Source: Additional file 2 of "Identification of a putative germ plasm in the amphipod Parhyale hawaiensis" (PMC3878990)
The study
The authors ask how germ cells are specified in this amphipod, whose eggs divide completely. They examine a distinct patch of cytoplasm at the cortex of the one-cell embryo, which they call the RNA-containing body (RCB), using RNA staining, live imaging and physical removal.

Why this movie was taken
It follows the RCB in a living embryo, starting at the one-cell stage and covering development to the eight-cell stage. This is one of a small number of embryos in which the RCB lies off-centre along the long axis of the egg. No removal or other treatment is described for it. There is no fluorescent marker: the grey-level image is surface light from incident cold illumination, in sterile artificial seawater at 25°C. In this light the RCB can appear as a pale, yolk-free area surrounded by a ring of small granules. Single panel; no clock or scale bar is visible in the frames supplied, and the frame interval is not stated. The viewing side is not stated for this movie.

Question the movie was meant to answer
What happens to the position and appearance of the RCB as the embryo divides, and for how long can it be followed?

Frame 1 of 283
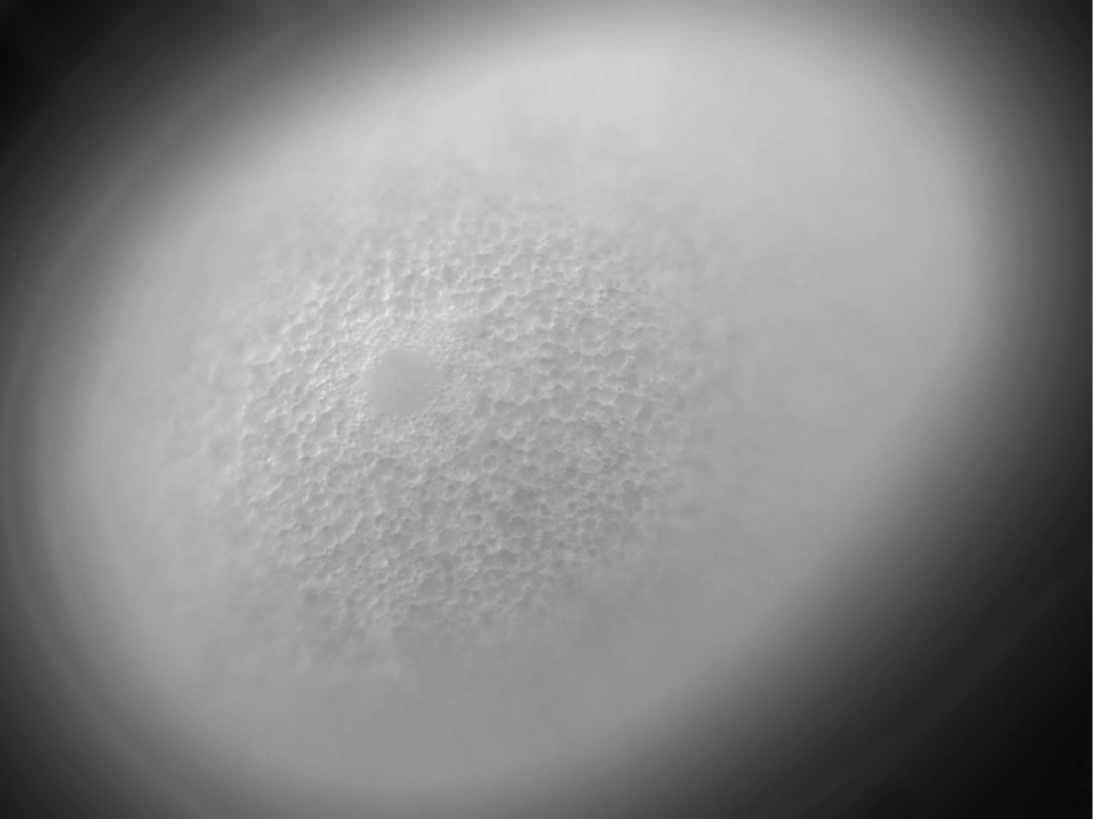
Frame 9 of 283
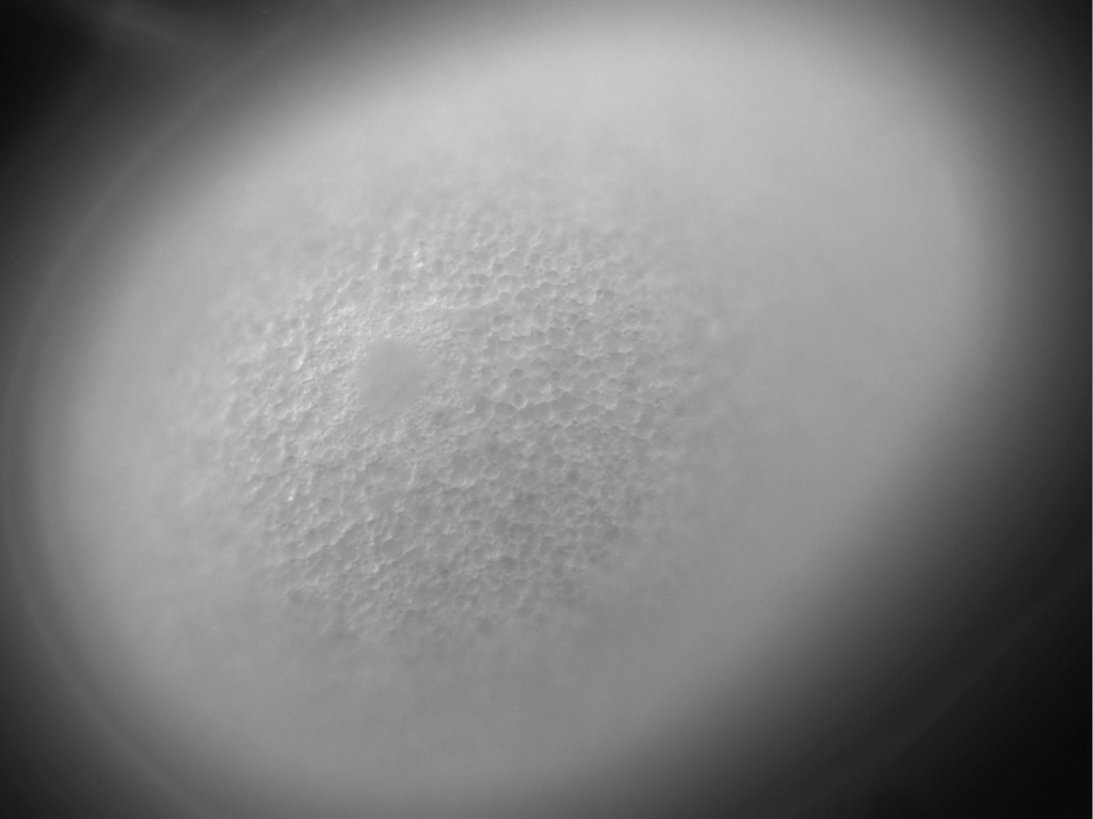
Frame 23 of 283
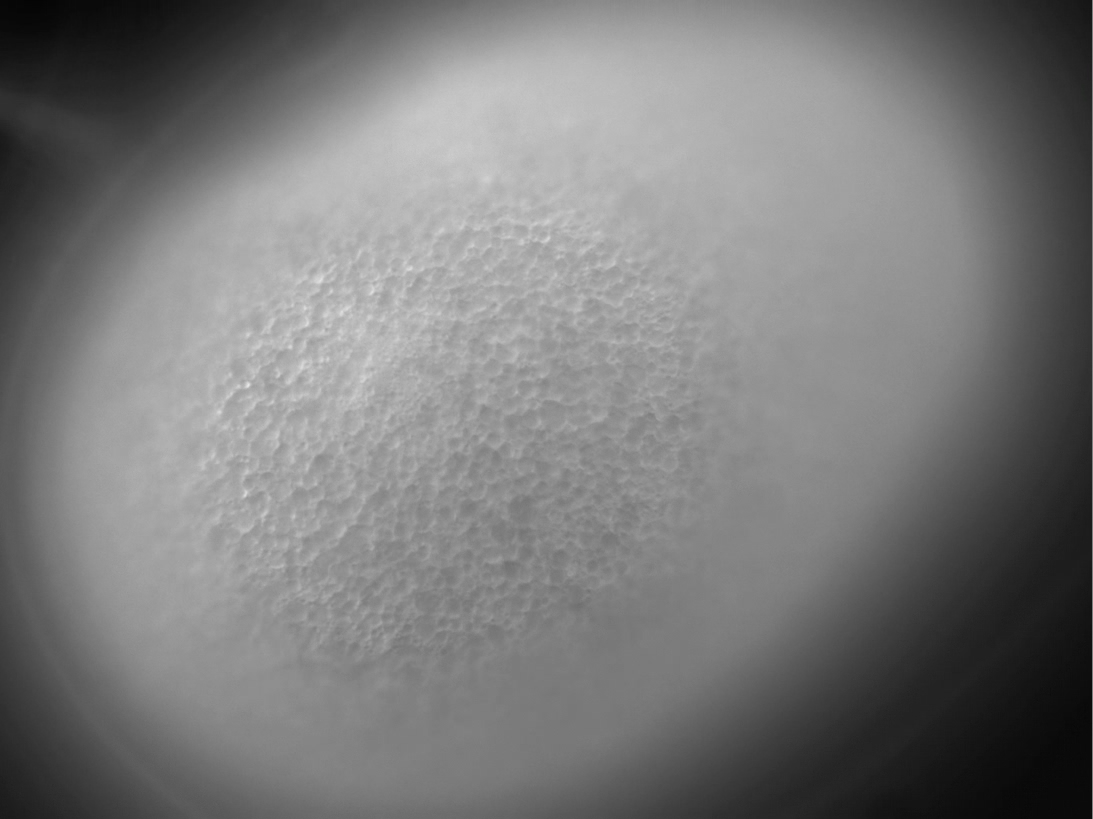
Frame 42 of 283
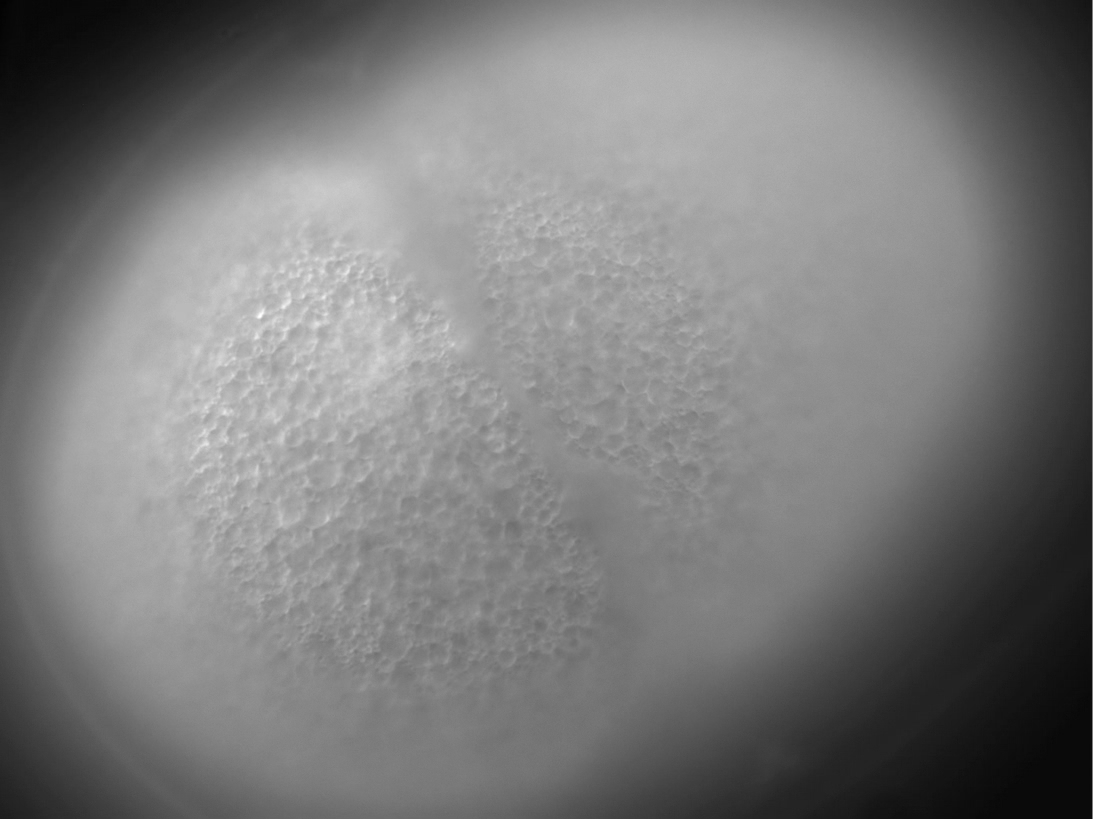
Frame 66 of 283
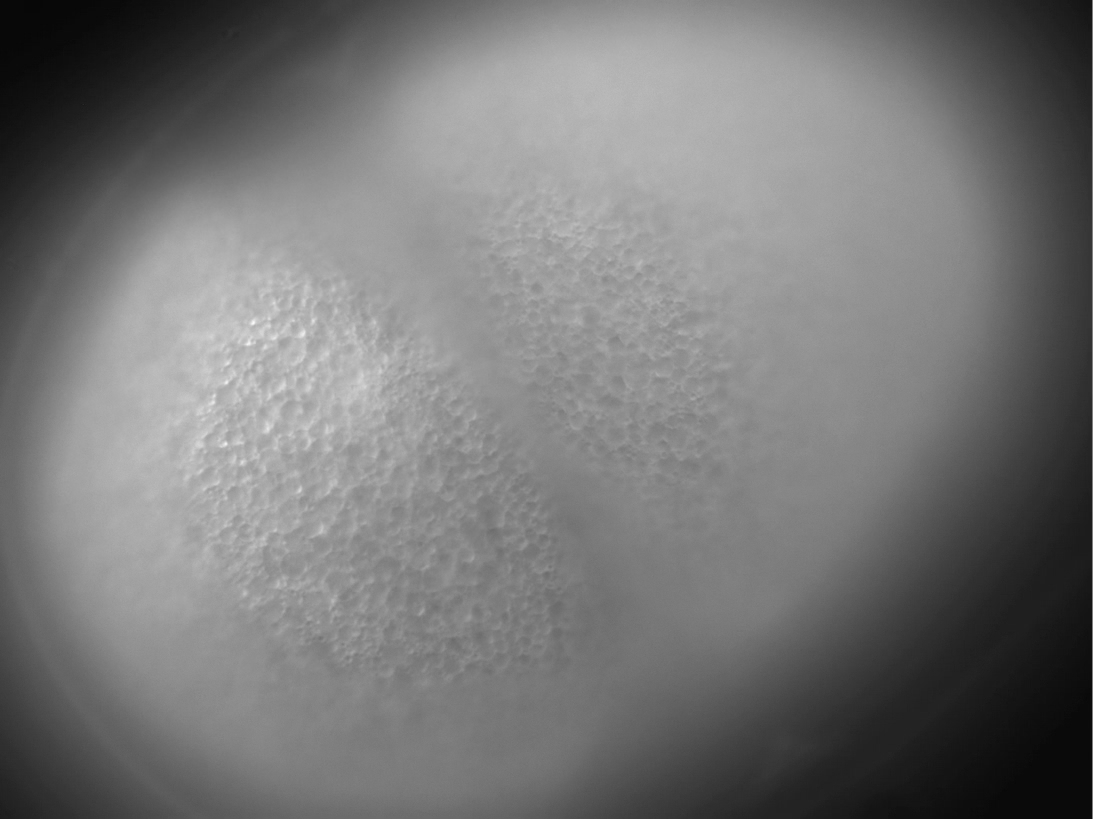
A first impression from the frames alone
The RCB's yolk-free face shuts abruptly before first cleavage, leaving a fine-granule field at the same place. Seen: the smooth patch is open at frame 9, gone by frame 17, and replaced by fine granules while the nearby coarse yolk stays sharp. My notes place the closure at about frames 12-15, with a general cortical contraction too small to account for it. Inference: the speed and timing suggest a cell-cycle-triggered step, such as sinking, constriction, or release of whatever excludes yolk, rather than slow diffusion. The background does not predict closure before any furrow forms.

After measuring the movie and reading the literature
Germ-plasm patch closes over before first division
In both filmed one-cell crustacean eggs, the smooth yolk-free face of the germ-plasm patch shuts shortly before the first division as the surrounding surface is drawn in around it, a change the source paper already describes in words.

What cannot be tested comes first. These movies have no depth, no cell-cycle marker, no inhibitor, no frame interval and no one-cell embryo lacking the RNA-containing body. Cause, trigger and true speed are therefore open.

The one-cell Parhyale egg carries a cortical patch seen in surface light as a smooth yolk-free disc ringed by fine granules. The first reader said that this disc shuts before first cleavage, leaving fine granules in place. In 2 of 2 one-cell embryos filmed, it does. Here the disc holds at about 2,800-3,300 px through frame 9, falls to about 1,050 px by frame 14 and is gone by frames 15-16, without moving. Nearby yolk stays sharp over frames 10-14, so most of the closing is not defocus. Fine texture remains, though less distinct. A furrow appears around frame 25, off to one side. In Additional file 1 the patch shrinks from frame 64 and the furrow follows near frame 76.

'Abruptly' is not secure. In both movies the last disappearance coincides with an image step (14 to 15 here, 69 to 70 there).

The contraction is local. Before the step, the surface around the patch contracts by a summed areal strain of -0.145, while 0 of 54 overlapping distant positions do so (range -0.019 to +0.032). Additional file 1 gives -0.261 with two quiet controls, but its field is too small for distant annuli. Several measurements complicate a simple shutting event: in the main movie the surround first expands, more than at all 52 distant positions; weak inflow continues afterwards; and inflow explains only about a third of the fall in patch radius. Sinking, constriction or covering by granules could supply the rest, and surface light cannot separate them.

The source paper already reports the event: just before first mitosis the ring granules coalesce and the yolk-free region moves below the cortex. It cites Additional file 1 and describes off-centre embryos only as keeping the patch at or near the cortex until second cleavage. None of its five figures shows or plots closure; Additional files 3 and 4 start too late. The nearest outside process that I opened is vegetal actomyosin flow in ascidian oocytes after fertilisation, which differs in stage, scale and animal.

Verdict: real, seen in two of two embryos, and already in the source paper. The addition is a measurement of local convergence, well sampled in one embryo, and a caution about the image steps.

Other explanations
Optical and whole-egg rivals:
1. Refocus as the whole explanation, about 5%. For: a step at final loss in 2 of 2 movies. Against: shrinkage and inflow precede it, with control yolk sharp.
2. General cortical contraction, about 2%. Against: 0 of 54 distant positions contract comparably in the main movie; in Additional file 1 only two controls.
3. Early furrow pulling, about 8%. For: closure soon precedes cleavage, and in Additional file 1 the patch lies on the future furrow. Against: in the main movie (one embryo) the furrow first appears elsewhere (y 341, x 470 at frame 25, against 375,390).
Mechanisms inside the preferred account, not exclusive and untested:
4. Local constriction of the cortex, about 35%. For: concentrated inflow. Against: inflow smaller than closure.
5. Small granules rising over or spreading into the face, about 25%. Surface light cannot separate cover from descent.
6. Slow diffusion: poor fit to a stable patch followed by directed convergence, but 'fast' cannot be stated without a frame interval.

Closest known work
PMC3878990 (opened, source) is nearest: same event in words, same stage, same granule behaviour. Left as new: only the measurement of area and local strain, and its occurrence in one off-centre embryo. PMC10866705 (opened at keyword passages): in ascidian oocytes cortical actomyosin flow towards the vegetal pole reorganises cytoplasm and forms a contraction pole where maternal mRNAs accumulate; similar in linking vegetal convergence with RNA-rich cytoplasm, but follows fertilisation, is a hemisphere-scale flow with actomyosin shown, and is in another phylum. PMC3572164 (opened at keyword passages): Parhyale RNA asymmetry at eight cells, no RCB closure in the passages returned. PMC12130248 (abstract only, not opened): zebrafish germ-plasm granules fuse at furrows. Penaeid intracellular body: known here only through the source discussion; searches 21 and 25 returned no open paper on it.

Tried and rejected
Defocus as whole cause: rejected before the step. General contraction: rejected in the main movie, 0 of 54. Flow-method artefact: optical flow and block matching agree. My earlier wording 'mild field-wide expansion' before closure is withdrawn for the main movie: expansion was strongest at the RCB; in Additional file 1 controls expand similarly. Real-time speed and last-stage abruptness: not measurable. Distant-annulus test in Additional file 1: could not be run, field too small. Detector areas after about frame 25 (main) and 76 (Additional file 1) are the furrow.

